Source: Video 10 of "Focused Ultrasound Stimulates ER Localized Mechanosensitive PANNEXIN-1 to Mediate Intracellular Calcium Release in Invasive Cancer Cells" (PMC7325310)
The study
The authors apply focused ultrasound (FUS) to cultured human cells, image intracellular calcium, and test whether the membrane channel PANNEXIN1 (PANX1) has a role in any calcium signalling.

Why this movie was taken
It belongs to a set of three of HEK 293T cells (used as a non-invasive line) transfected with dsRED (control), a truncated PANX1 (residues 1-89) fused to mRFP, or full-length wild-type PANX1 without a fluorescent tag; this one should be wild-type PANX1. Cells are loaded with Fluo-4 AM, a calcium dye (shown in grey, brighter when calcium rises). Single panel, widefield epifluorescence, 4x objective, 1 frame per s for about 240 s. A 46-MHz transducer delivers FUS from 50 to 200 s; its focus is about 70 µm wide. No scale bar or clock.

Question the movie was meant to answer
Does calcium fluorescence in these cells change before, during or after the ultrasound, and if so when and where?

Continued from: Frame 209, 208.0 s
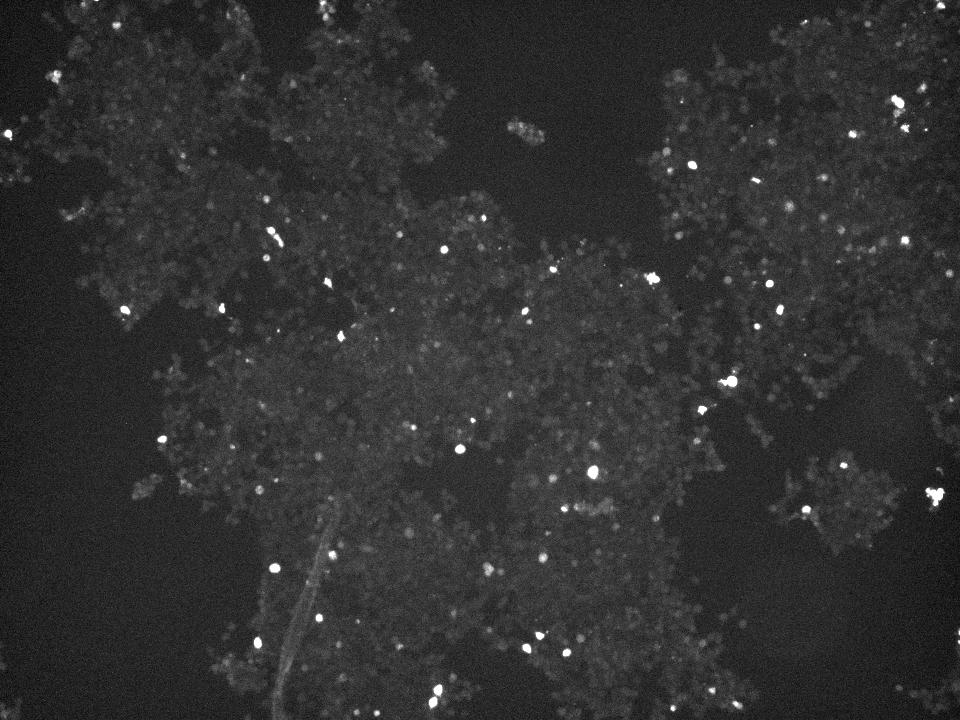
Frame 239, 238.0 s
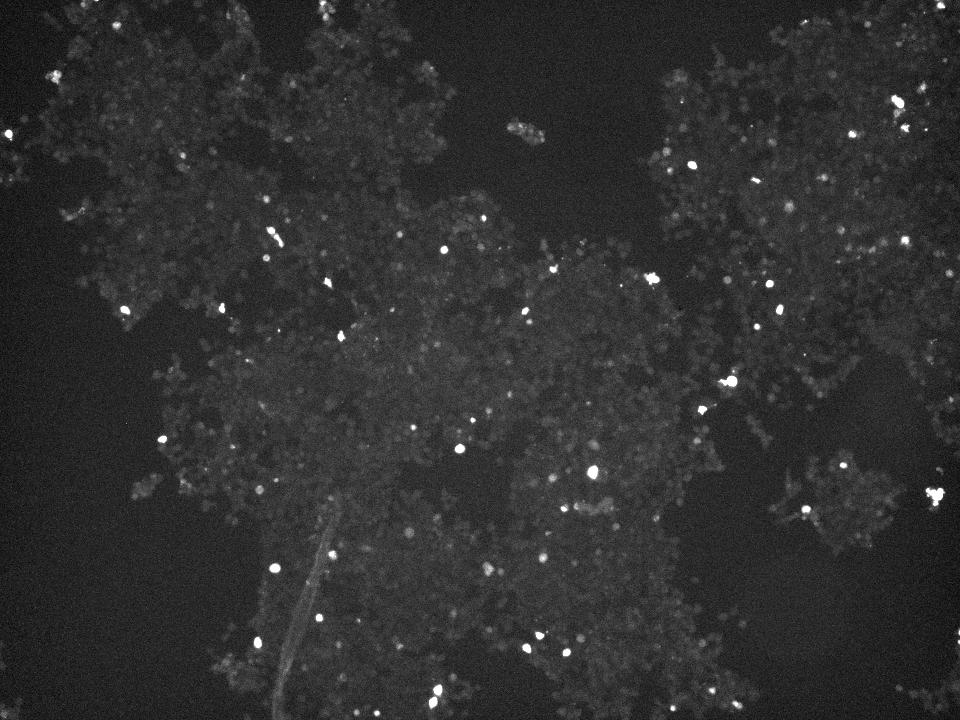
The HEK 293T cells stay near resting calcium for the rest of the recording, now about 38 s past the scheduled end of ultrasound. Fluo-4 in the former cluster makes no collective rise or drop, so there is no sign of an "off" response, even allowing for a delay like the roughly 17 s before the first response.

Single-cell activity becomes sparse again: about eight cells are raised at 228-238 s, against about a dozen at 208 s, and few new rises begin. That approaches the quiet before ultrasound and suggests that the long scattered tail belonged to the stimulus response. The cell in the left part of the central island, bright at 208 s, is near rest by about 225 s while its neighbours stay dim, so its calcium clearance still works. One small cell at the lower edge of the former cluster rises again after about 225 s, alone. The persistently bright, compact cells remain bright, as expected for dying or heavily dye-loaded cells.

Overall, the response was delayed, began near the probable focus, spread raggedly outward and largely faded there before stimulation ended. Accumulating ATP, with PANX1 as one possible release path, followed by receptor desensitization would fit, as would slow mechanosensitive entry that adapts. Separating these needs the dsRED and truncated-PANX1 movies and channel or receptor blockers; this movie alone cannot assign the response to PANX1.

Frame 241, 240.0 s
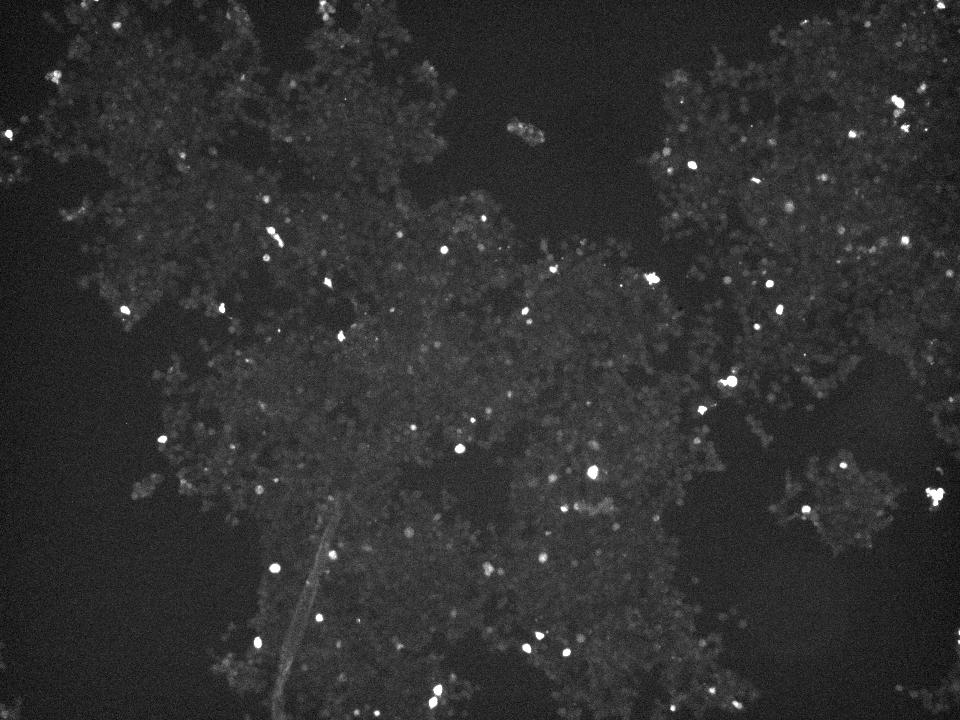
The HEK 293T cells end the recording at or near resting calcium, 40 s after the ultrasound was due to stop. Over these last two seconds, Fluo-4 stays dim across the islands and no cell changes clearly beyond frame-to-frame flicker. The former cluster is as quiet as its surroundings apart from the one small cell still raised at its lower edge, and the compact bright cells hold their intensity and position.

The cluster has now gone more than 100 s without a second collective rise, most of that time with ultrasound still scheduled. Its attached cells kept their places and cleared their calcium, so they show no sign of lasting membrane damage, although a calcium dye cannot rule out subtler injury. Whether they are still refractory or simply lack a trigger is unknown; a second ultrasound pulse after a rest could test that.

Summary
The HEK 293T cells kept cytosolic calcium low at first, so Fluo-4 was dim except in scattered compact cells that are probably dying or heavily dye-loaded. One cell raised its calcium strongly and spontaneously from about 35 s without recruiting neighbours. At 50 s, when ultrasound was due, two loose bright cells were swept outward, probably by acoustic streaming, while attached cells stayed in place. Their paths trace back to the middle of the central island, the probable focus.

The calcium response began there. The first cells started to rise at about 67-68 s, 17 s after onset, and a loose cluster had formed by 88 s. Each early responder recovered within tens of seconds while other cells joined farther out, so the number of bright cells peaked at about 50 near 113 s. The centre was mostly quiet from about 133 s, but scattered cells farther out kept firing, ever more rarely, through the rest of the ultrasound and close to baseline by 240 s.

A plausible route is mechanical stimulation, ATP release (possibly through PANX1), P2Y-driven ER calcium release, then pump-driven recovery and desensitization. This movie shows only the calcium changes.

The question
Yes, calcium fluorescence changes, mainly during the ultrasound. Before it, the culture is quiet apart from one strong and a few weak spontaneous risers. During it, a rise begins at 67-68 s near the probable focus, spreads raggedly outward, peaks near 113 s and wanes from the centre first. After 200 s, single-cell rises dwindle, with no collective "off" response.

The same count of clear, brief rises between 60 and 200 s gives 154 cells here, against 15 and 24 in the movies probably showing dsRED and truncated-PANX1 cells and 8 in untransfected HEK 293T cells. Clustered, ordered activity is therefore not the usual response of these cells to ultrasound. If this is the wild-type PANX1 movie, PANX1 expression goes with a new calcium response. One movie per condition, unseen expression, a crowded dsRED culture and a construct that is only probable leave its causal role unproven.

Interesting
First, the response starts where the loose cells were driven from and reaches cells far beyond a 70 µm focus. I am confident in the place and the general outward order, less so in any speed, because the spread is ragged. In PC-3 and DU-145 cancer cells, ultrasound waves begin after 5-25 s, travel at about 50-100 µm/s and depend on extracellular messengers (PMC5545605). Apyrase, P2Y blockers and an ATP sensor would test whether ATP carries the signal here.

Second, the centre quietens while ultrasound should still be on, and outer cells continue. This suggests adaptation, receptor desensitization or local loss of ATP. I am confident in the decline, but not its mechanism. Adding ATP at 150 s and repeating the ultrasound after varied rests would help separate these. Responders also sit among quiet cells; a separate fluorescent marker for PANX1, or staining afterwards, could match expression to response.

Third, the spontaneous riser peaks at about 52 s and falls only slowly, still keeping nearly 60% of its rise at 240 s, whereas ultrasound responders recover within tens of seconds. This suggests failed clearance or a membrane leak in that one cell, although dye loss could add to the decline. A ratiometric calcium sensor with a membrane-impermeant dye could distinguish these.

